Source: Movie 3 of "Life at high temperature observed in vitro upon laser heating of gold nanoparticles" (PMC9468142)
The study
The authors heat a small part of a microscope's field of view by shining an infrared (800 nm) laser on a coverslip covered with gold nanoparticles, so that heat-loving microorganisms can be filmed while the rest of the microscope stays at room temperature.

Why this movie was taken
It tests the method on Geobacillus stearothermophilus, a rod-shaped, motile, thermophilic, aerobic bacterium, in LB medium in a layer about 15 µm thick between two coverslips. Samples were usually pre-incubated for 1 h at 60 °C before imaging. Single panel, label-free grey image (the paper calls it both optical thickness and intensity; it looks like intensity). The laser is switched on at time 0; "ON" marks laser on. The red disc with a darker rim marks the laser-lit area. Coloured contour lines are isotherms from the measured temperature map, with 60 °C and 50 °C labelled; temperature falls with distance outside the laser area. Printed clock from -0h10 to 3h20, about 5 min per frame (from the frame count). Scale bar 20 µm.

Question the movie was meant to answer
What do the bacteria do before and after the laser is switched on, and does it depend on where they lie in the temperature map?

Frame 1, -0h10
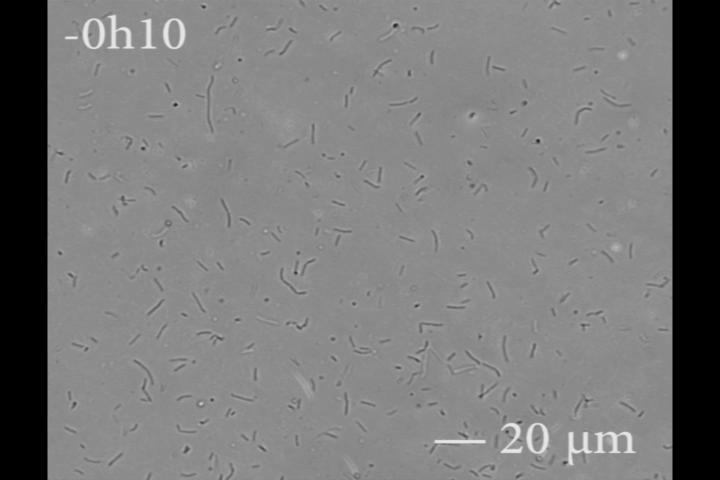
These rods are Geobacillus stearothermophilus, a flagellated, aerobic thermophile whose enzymes, ribosomes and membrane lipids are tuned to heat. From other work, it grows fastest at roughly 55-65 °C and hardly at all below about 40 °C. When warm, each rod elongates by inserting new wall, divides at a mid-cell septum, and can swim with ion-driven flagellar motors powered by respiration. At room temperature its membranes stiffen and its metabolism slows too much for growth, but the cells can survive.

Here the medium is still unheated, ten minutes before the laser starts, so the population is probably idling. Most cells lie scattered as single rods about 4-9 µm long, with some angled pairs and short chains, probably sisters still joined after division during the 60 °C pre-incubation. A few filaments reach about 20 µm. No crowded microcolonies are present. Pale, blurred rods lie at other depths in the liquid layer, while compact dark dots could be upright rods, spores or debris. One frame cannot show whether cells swim or grow.

The heating will test whether warmth alone revives growth and motility, and over which isotherms. Because all cells share one medium, the cooler ones serve as built-in controls, although swimmers and oxygen can move between zones.

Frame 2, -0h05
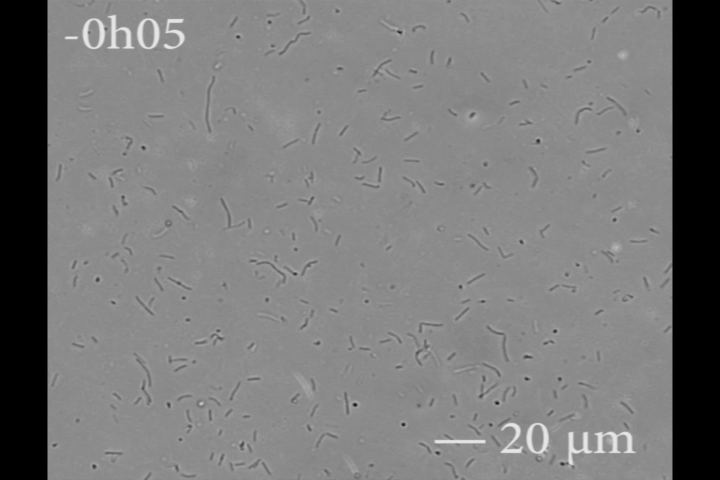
Without heat, the Geobacillus population is mobile but not visibly growing. Many rods have left their places or turned within five minutes, while others have held position and angle, including the longest filament, the bent pair and several pale rods, so part of the population is probably stuck to the glass and the rest is free in the liquid. Brownian motion could carry a free 5 µm rod about 10-20 µm in this time, and slow fluid drift could add to that, so the rearrangement does not require flagellar swimming; two frames this far apart cannot rule it out.

The cells that stayed put show no measurable elongation, and the long filament is still about 23 µm, as expected for a thermophile too cold to build wall. One anchored rod now meets a second rod at its tip, as if a drifting cell had touched it, so some of the angled pairs I called probable sisters may be chance contacts.

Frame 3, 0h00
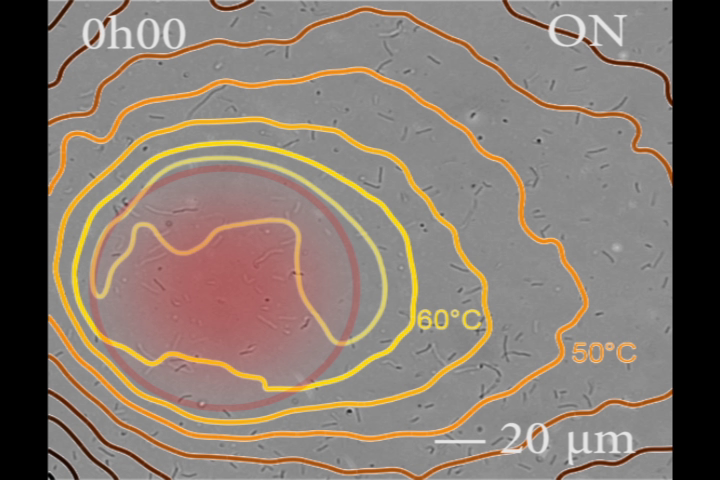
Heat has just reached these cells, so the thermophile now sits across a range from well below 50 °C to about 65 °C. The isotherms are 5 °C apart, so most of the laser-lit area is at about 60-65 °C, near the known optimum; a crescent along its upper and right rim, reaching beyond the disc, exceeds 65 °C, and a strip along its lower rim is only 55-60 °C. In a related strain, growth peaks at about 62-66 °C and drops sharply above that (PMC10689506). Warming should quickly speed respiration and loosen the membranes, and flagellar motors could restart within seconds to minutes, whereas visible growth needs many minutes of wall synthesis. I see no elongation or new division here.

Rods in the hot area have largely changed place or angle, while several farther out, including the angled cluster beyond the 60 °C line and the bent filament near 50 °C, have stayed put. Revived swimming could explain this, but so could heat-driven flow or detachment from the glass. Their paler, outlined look probably reflects heat bending the light and shifting focus, not cell death.

The long filament, between 50 and 55 °C, appears to have swung to a new angle, so I was probably wrong to think it firmly stuck.

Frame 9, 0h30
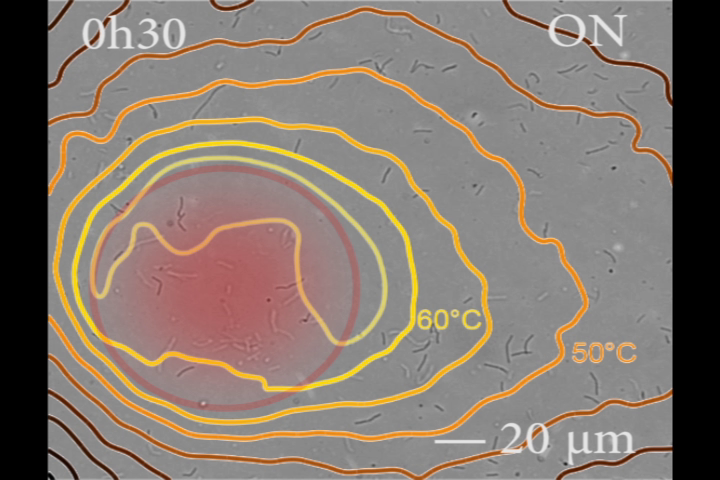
Cells in the hot zone now show the first good evidence of growth. A rod that came to rest near the upper edge of the laser-lit area by 0h05 lengthens in place from about 12 µm to 17 µm. From about 0h20 it kinks, and by 0h30 it is an angled chain with a short side arm. A single dark rod deeper in the hot area, at 60-65 °C, also bends sharply at mid-length by 0h25. Heat has probably restored respiration and wall synthesis. Sisters that stay joined while elongating against the glass would buckle or hinge at new septa, though I cannot see septa, and a touching neighbour could add a segment.

The cells do not restart together: a lone rod low in the laser-lit area, at 55-60 °C, holds near 8 µm until 0h25 and is barely longer at 0h30. Pale rods also form a denser group lower in the hot area, through growth, gathering or both.

Meanwhile, many single rods have disappeared from the liquid between the 60 and 50 °C lines and beyond. Revived swimming, heat-driven flow or drift along the temperature gradient could have carried them away or out of focus; their loss does not by itself mean death. The long filament, between 50 and 55 °C, has held its new angle without clear elongation.

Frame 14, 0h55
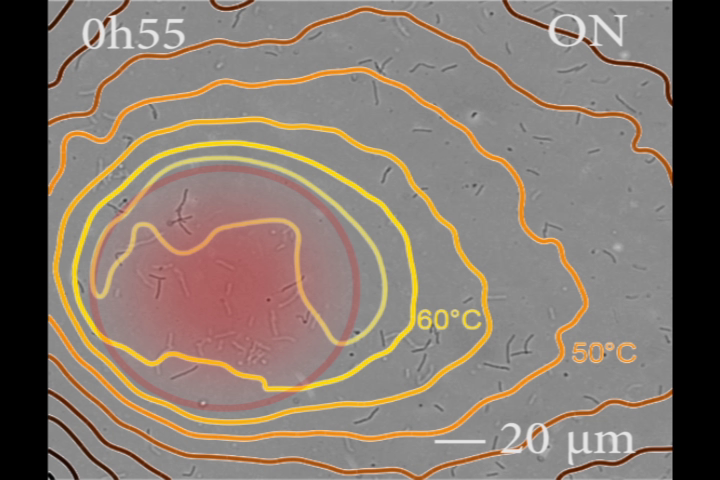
Cells in the hot zone are now turning growth into small colonies. The angled chain near the upper edge of the laser-lit area gains side arms through 0h45-0h50 and becomes a crossed cluster. Its combined arms reach roughly 35 µm, against about 19 µm at 0h30 and 12 µm at 0h05, a gain compatible with a doubling time of about half an hour. These rods do not truly branch, so the arms are probably sisters that elongated, divided and hinged or slid past each other while still stuck together; an arriving cell could still have supplied an arm. The T-shaped group deeper in the hot area also extends.

The cleanest growth is in cells with no neighbour to add length. The lone rod low in the laser-lit area, at 55-60 °C, lengthens smoothly from about 9 µm at 0h30 to 13 µm, and a curled rod near the laser area's right side from about 7 to 10 µm since 0h40. Pale rods become denser low in the hot area. Those anchored outside its upper left edge, at 55-60 °C, increase slightly, by growth, arrival or both.

Many anchored rods beyond the 50 °C line look almost unchanged, supporting temperature control of growth. The branched group between 50 and 55 °C, in place since 0h05, has gained only about a tenth in length. The long filament leaves its site around 0h45, so it was only loosely held.

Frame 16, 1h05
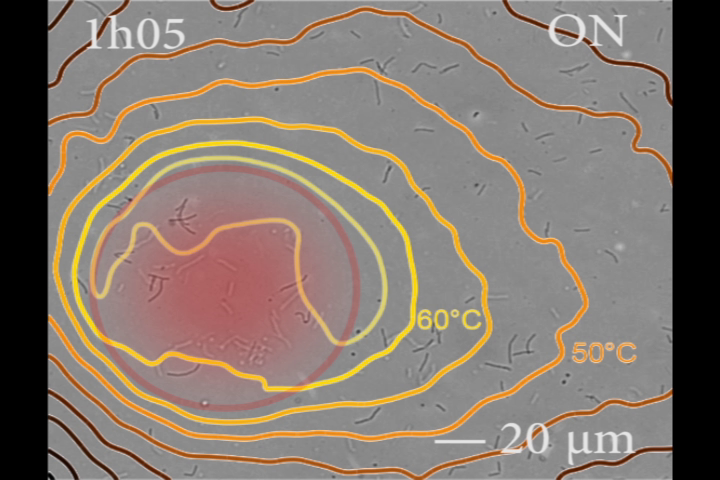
Colonies in the hot zone keep growing, and their cells now seem to pack side by side instead of only extending end to end. In the crossed cluster near the upper edge of the laser-lit area, the long outer arm shortens while short arms multiply beside it, as if joined sisters had separated at a septum and folded back alongside each other. The T-shaped group similarly gains a second, nearly parallel leg. The lone filament low in the laser-lit area, just outside the 60 °C line, changes from nearly straight to bowed and lengthens from roughly 13 to 15.5 µm, as expected if new wall is inserted while parts of the cell stick to the glass and force it to buckle. Its steady gain shows that 55-60 °C is warm enough for brisk growth.

The pale rods anchored outside the hot area's upper left edge, near 55-60 °C, mostly hold their places, while one or two loose rods among them come and go. Anchored groups near 50 °C, including the branched one, barely change, so visible growth still favours the hotter zones.

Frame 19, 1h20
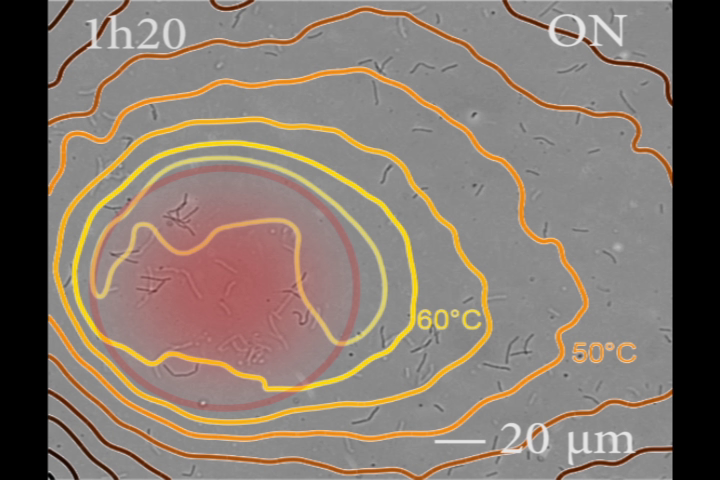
The anchored colonies in the laser-lit area are still multiplying, and joined cells are bending and sliding as they run out of straight paths along the glass. The crossed cluster gains arms and becomes a tighter fan of rods, while the T-shaped group turns into several near-parallel rods crossed by others. The bowed filament low in the laser-lit area, at 55-60 °C, reaches about 19 µm and bends further into angled segments, probably hinging at new septa, although no septa are visible. The curled filament near the laser area's right side lengthens to about 15 µm. Pale cells nearer the center now form a longer, winding chain, suggesting that growth continues there too, unless separate cells joined end to end.

Not every new cell comes from division on the spot. A single dark rod appears by 1h15 just outside the 60 °C line at the left edge, too fast for local growth, so it must have swum, drifted or settled into focus there. The pale rods outside the upper left edge stay anchored in place. Groups near 50 °C remain almost unchanged.

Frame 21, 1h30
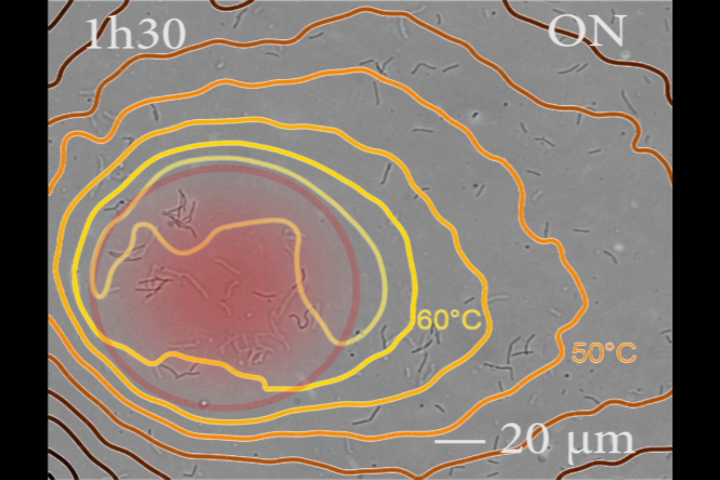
Anchored cells in the laser-lit area keep inserting wall, and because they hardly spread, the new length goes into bending and packing. The crossed cluster near the upper edge lengthens from roughly 18 to 21 µm end to end while its rods line up into a tighter mesh. This is probably continued elongation and division with sisters sliding along each other; overlap hides too much of the cluster for a doubling time. The hooked filament near the laser area's right side grows from about 15.5 to 19 µm and winds into a longer S, and the bowed filament low down breaks its curve into a zigzag of angled segments. Both fit growth between stuck points, with hinging at new septa a guess. Pale rods around the center lengthen, and the group below them spreads.

Loss and motion also occur here: the dark cluster at the right side breaks up after 1h25 and a rod appears nearer the center, so some cells probably detached or swam. Anchored groups near 50 °C change too little in ten minutes to show growth.

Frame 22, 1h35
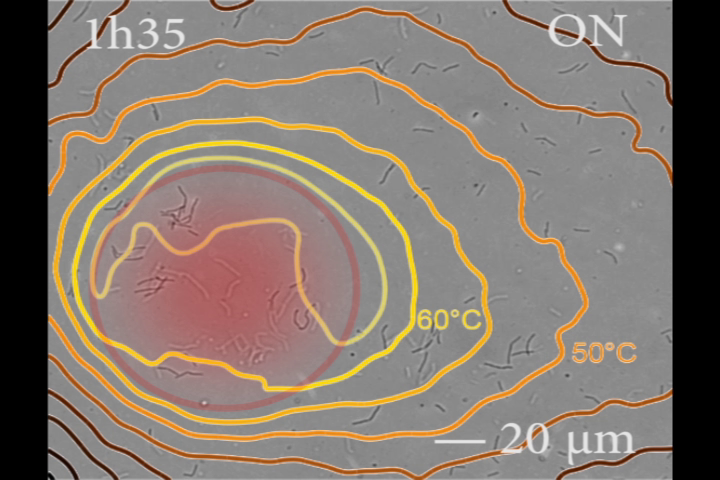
Cells in the laser-lit area now rearrange more than they visibly spread, as expected when joined sisters keep growing between stuck points and bending stress is released at weak joints. In the crossed cluster near the upper edge, a clear gap now separates the lower outer rod from the arm it seemed continuous with at 1h30. Wall-cutting enzymes probably finished splitting a septum there, although a hinge or slip where two rods merely touched would look similar. Just below and to the left, one rod of a small group swings to a steeper angle. The S-shaped filament near the right side, now about 21 µm long, curls into a nearly closed hook, having roughly doubled in the past 40 minutes. The zigzag filament low down flattens into a longer, straighter chain. Five minutes is too short to measure a length gain in the overlapping cells.

The pale rods beyond the upper left edge, near 55-60 °C, keep their places, as expected of anchored cells. Anchored groups near 50 °C hold their shapes.

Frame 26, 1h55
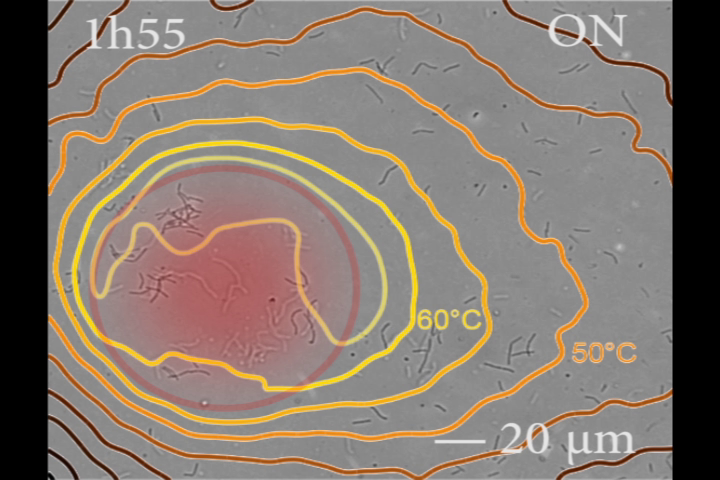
Cells in the laser-lit area are still multiplying, and the crossed cluster near the upper edge now mostly fills in rather than spreading. Its rods gain side arms from 1h40 and form a dense mesh by 1h50-1h55, while the cluster widens only from about 16 to 19 µm. This fits sisters that elongate, divide and slide across one another while partly stuck. The small group below and to the left shows the same cycle: one arm reaches outward through 1h50, then sits at a sharper angle by 1h55, probably hinging at a septum. Pale cells near the center gain new arms, and the curled hook at the right opens into two long strands, through splitting or rearrangement.

The pale rods outside the laser's upper left edge shift a little but do not clearly increase. A rod outside the laser disc on the opposite side, at 60-65 °C, has lengthened from about 7 µm in the first 50 minutes to 14 µm and bows as it grows, so growth does not require direct laser light.

Most anchored groups near 50 °C are unchanged. A bent pair below the laser area now appears as two separated rods, which could be joined cells parting without growth.

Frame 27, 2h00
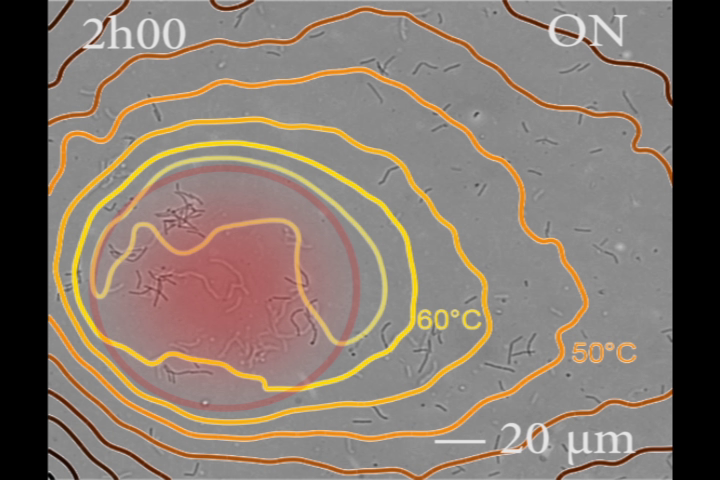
Growth in the laser-lit area now shows mainly as rearrangement inside colonies that are already dense. In the crossed cluster near the upper edge, the rod lying apart at the lower right now lines up with a longer arm reaching into the mesh, and the lower left arm is replaced by a small triangle of short rods. The cluster stays about 19-20 µm wide. Partly stuck sisters probably push past one another as they elongate and hinge at weak joints; with so much overlap, five minutes cannot separate new length from sliding. Pale cells near the center and the segments at the right side also shift and curl, while the small group below and to the left of the cluster barely changes.

Just beyond the 50 °C line, a lone rod becomes an angled group about twice as long. That is too fast for division, so a neighbour probably arrived. The pale rods outside the upper left edge persist, and most other anchored cells hold still.

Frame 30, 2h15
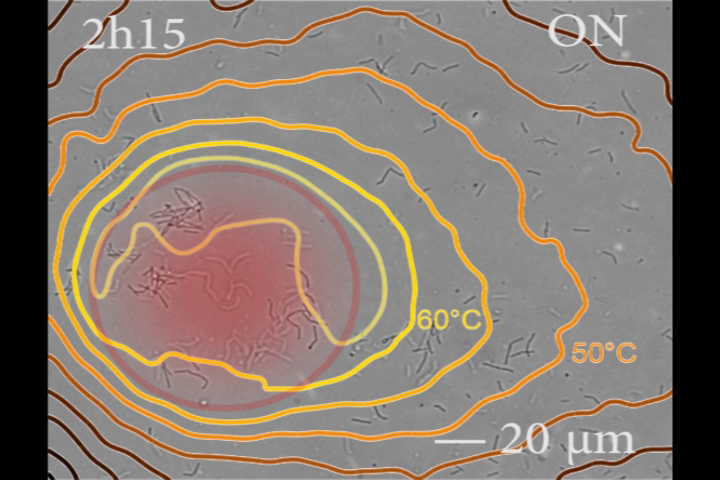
Growing sisters in the laser-lit area keep buckling and folding because they remain partly joined or stuck. In the crossed cluster near the upper edge, the top arm bends over by 2h05, arches by 2h10 and forms a narrow loop by 2h15, while the lower right arm folds in or departs. The cluster stays about 20 µm wide, so growth probably goes into packing. The T-shaped group grows denser, the low filament hooks downward, and pale cells near the center gain side arms by 2h10, through division or arrival.

Just inside the 55 °C isotherm and well outside the laser disc, a gently bent cell becomes sharply angled and lengthens from roughly 12.5 to 16 µm. It was about 8 µm long in the first half hour and has lengthened gradually since, so this is very probably slow growth, not an attached neighbour, and it again occurs where no laser light falls.

The group beyond 50 °C shrinks back to a short rod by 2h10, supporting my reading that its gain was a temporary arrival. The bowed rod just inside 60 °C, doubled in length to about 14 µm, leaves its site by 2h15, so an anchored cell can detach after growing; most cooler anchored groups barely change.

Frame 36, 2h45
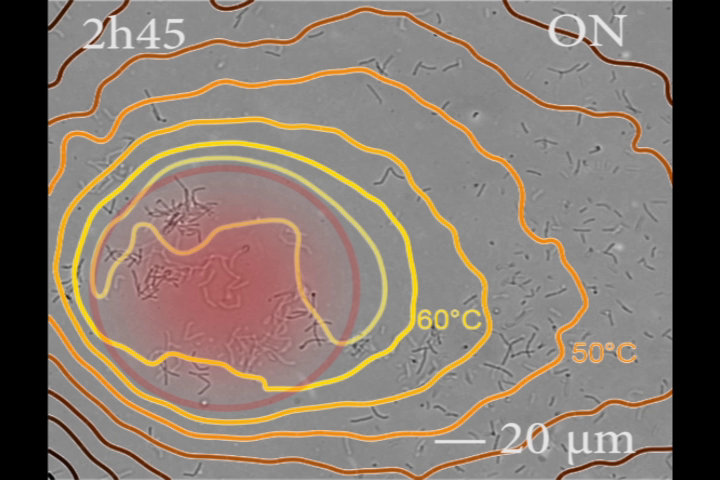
A crowd of Geobacillus cells now passes into the cooler medium, while the hot colonies keep growing. Separate, mostly short rods begin to increase from about 2h20 on the broad, gently sloping side of the temperature map. By 2h45 they fill the liquid around and beyond the 50 °C line, where few cells lay at 2h15, while the upper part of the liquid just outside 60 °C stays sparse. Scattered single cells appearing this fast must mostly have arrived rather than divided locally. They may be daughters shed from hot colonies that swim or drift out, then slow where it is cooler; cells from outside the field or other depths are also possible. Oxygen shortage in the crowded center could drive such an exit, but that is a guess. In the same half hour, cells pile into a dense clump just outside the laser disc's lower right rim, at 60-65 °C. It is obvious by 2h25 and stays, again too sudden for local division.

Growth at the heat source continues. The crossed cluster's loop opens by 2h25 and it spreads into radiating arms, from roughly 21 to 28 µm wide, so it is no longer only packing. Pale central cells form longer winding chains. The pale group outside the upper left edge thickens steadily, which makes local growth at 55-60 °C likely there too.

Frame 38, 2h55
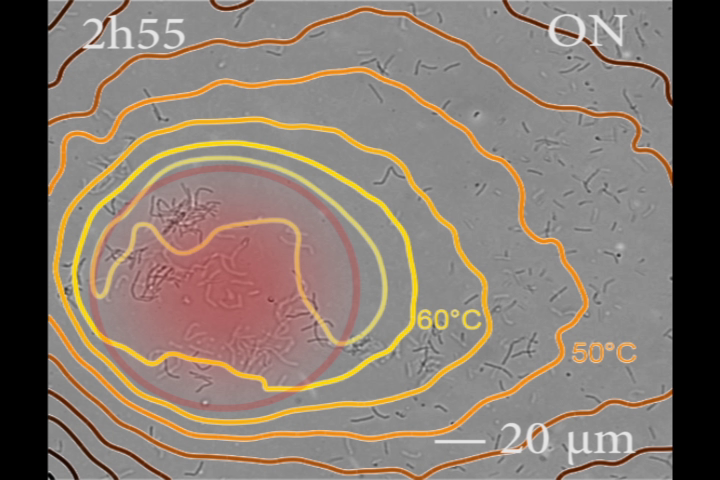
The free-living Geobacillus cells are still on the move, while anchored sisters keep packing the hot colonies. Around and beyond 50 °C, most short rods change place or angle at each five-minute step, yet a close pair on the hotter side of the 50 °C line and the branched group nearby stay put. The crowd thins where it first appeared and gathers farther up along the 50 °C line by 2h55, so its center shifts about 15 µm in ten minutes. This is a travelling population, not colonies founded there. Swimming rods typically cover that distance in seconds, so the crowd as a whole moves slowly, as a band following a preferred oxygen or temperature range might, or as cells carried by slow flow would.

In the laser-lit area, the crossed cluster stays about 27 µm wide while its outer arms shorten or fold in and its mesh thickens. The neighbouring T-shaped group lines up into curved, near-parallel rods, probably growing sisters sliding alongside each other. Pale central chains now look more broken into short segments, by septum splitting or rearrangement. The dark rods just outside the left edge, near 55-60 °C, remain a settled group, through growth, earlier arrival or both.

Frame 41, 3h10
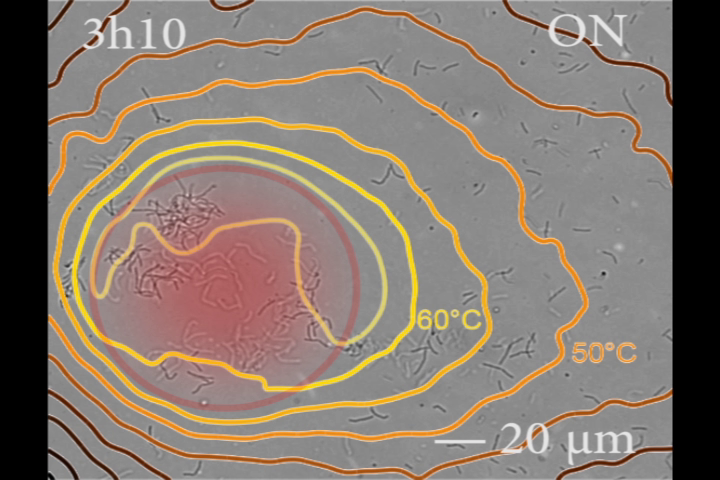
The hot colonies keep growing while many of the free Geobacillus cells leave the cooler medium. Short rods around and beyond 50 °C are still numerous at 3h00, mainly at the far upper end of the band, and thin out by 3h05; by 3h10 the free rods are well under half their 2h45 number, though still more than before the crowd came. This was largely a passing wave. The cells may have swum, drifted or lifted out of focus; such quick loss does not indicate death, and the branched group between 50 and 55 °C stays anchored.

In the laser-lit area, buckled chains seem to release their bends. The crossed cluster sends out a straight upper arm by 3h00, then its folded left side gives way to a roughly 13 µm outward arm by 3h05, which swings level by 3h10. Overall width rises from about 27 to 38 µm, too fast for growth alone, so septum splitting or unfolding probably adds reach. The T-shaped group's parallel rods also fan apart. Rods thicken at the laser area's right side and pale chains lengthen centrally, through growth, arrival or both.

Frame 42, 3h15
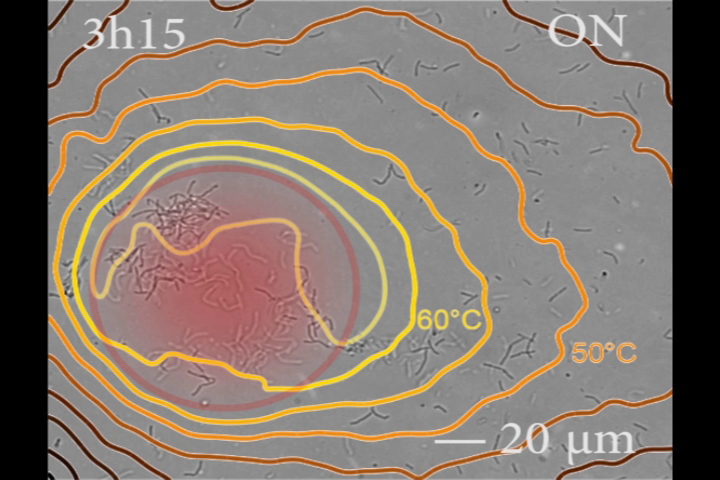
Growing sisters in the hot colonies are still pivoting and splaying. The crossed cluster near the upper edge stays about 36-38 µm wide, so most of the rapid spread seen by 3h10 persists, though its parts keep moving. The level left arm tilts outward and down, new short arms appear above it, and the straight upper arm now leans the other way or has been replaced. Rods probably hinge at weak septa while elongation pushes on them. The lower edge of the T-shaped group likewise opens from a closed bundle into several outward legs, and its neighbour reaches toward it, narrowing the gap between colonies.

Pale central chains keep their winding course, and pale rods thicken lower in the hot area, through growth or arrival. The dark rods outside the left edge stay settled there.

Just inside the 55 °C line, two short rods that lay side by side at 3h10 open into a V without clear lengthening. Only one rod was plain there at 3h05, so the second is probably an arrival now hinged on its neighbour. The branched group between 50 and 55 °C holds while free rods still come and go.

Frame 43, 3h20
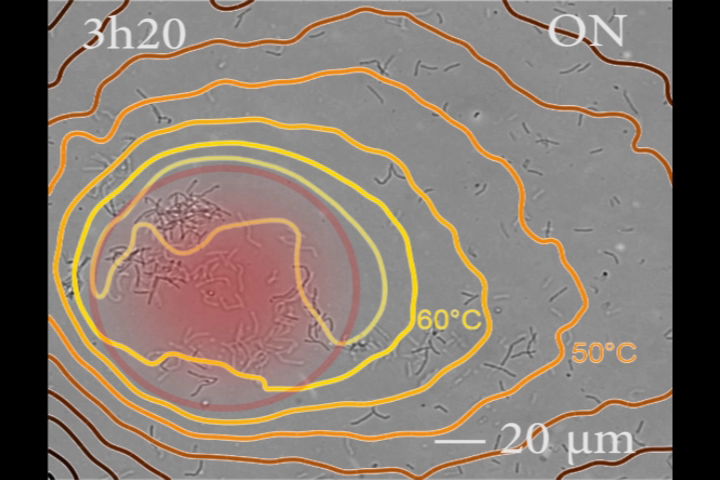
Joined sisters in the hot colonies keep hinging and sliding, with little net spread over these last five minutes. The crossed cluster stays about 38 µm wide while its left arm swings farther down. The arm reaching between the T-shaped group and its neighbour flattens, but the two colonies stay nearly in contact. A pale filament near the center turns steeply or is replaced, and the chain at the right side bends upward. Free rods around 50 °C again change places, while the branched group and most angled groups hold.

Over the whole heating, growth followed temperature, not laser light. Anchored rods at 60-65 °C built dense colonies. A filament at 55-60 °C grew from about 8 to 20 µm by 1h20, and a cell just inside 55 °C, outside the laser disc, grew from 8 to 20 µm only over three hours. The branched group at 50-55 °C gained about 45% in length, and most anchored rods near or beyond 50 °C changed little. This supports local warmth reviving growth in the same medium. Motility is less certain: free rods moved even before heating, and five-minute steps cannot separate swimming from drift or flow.

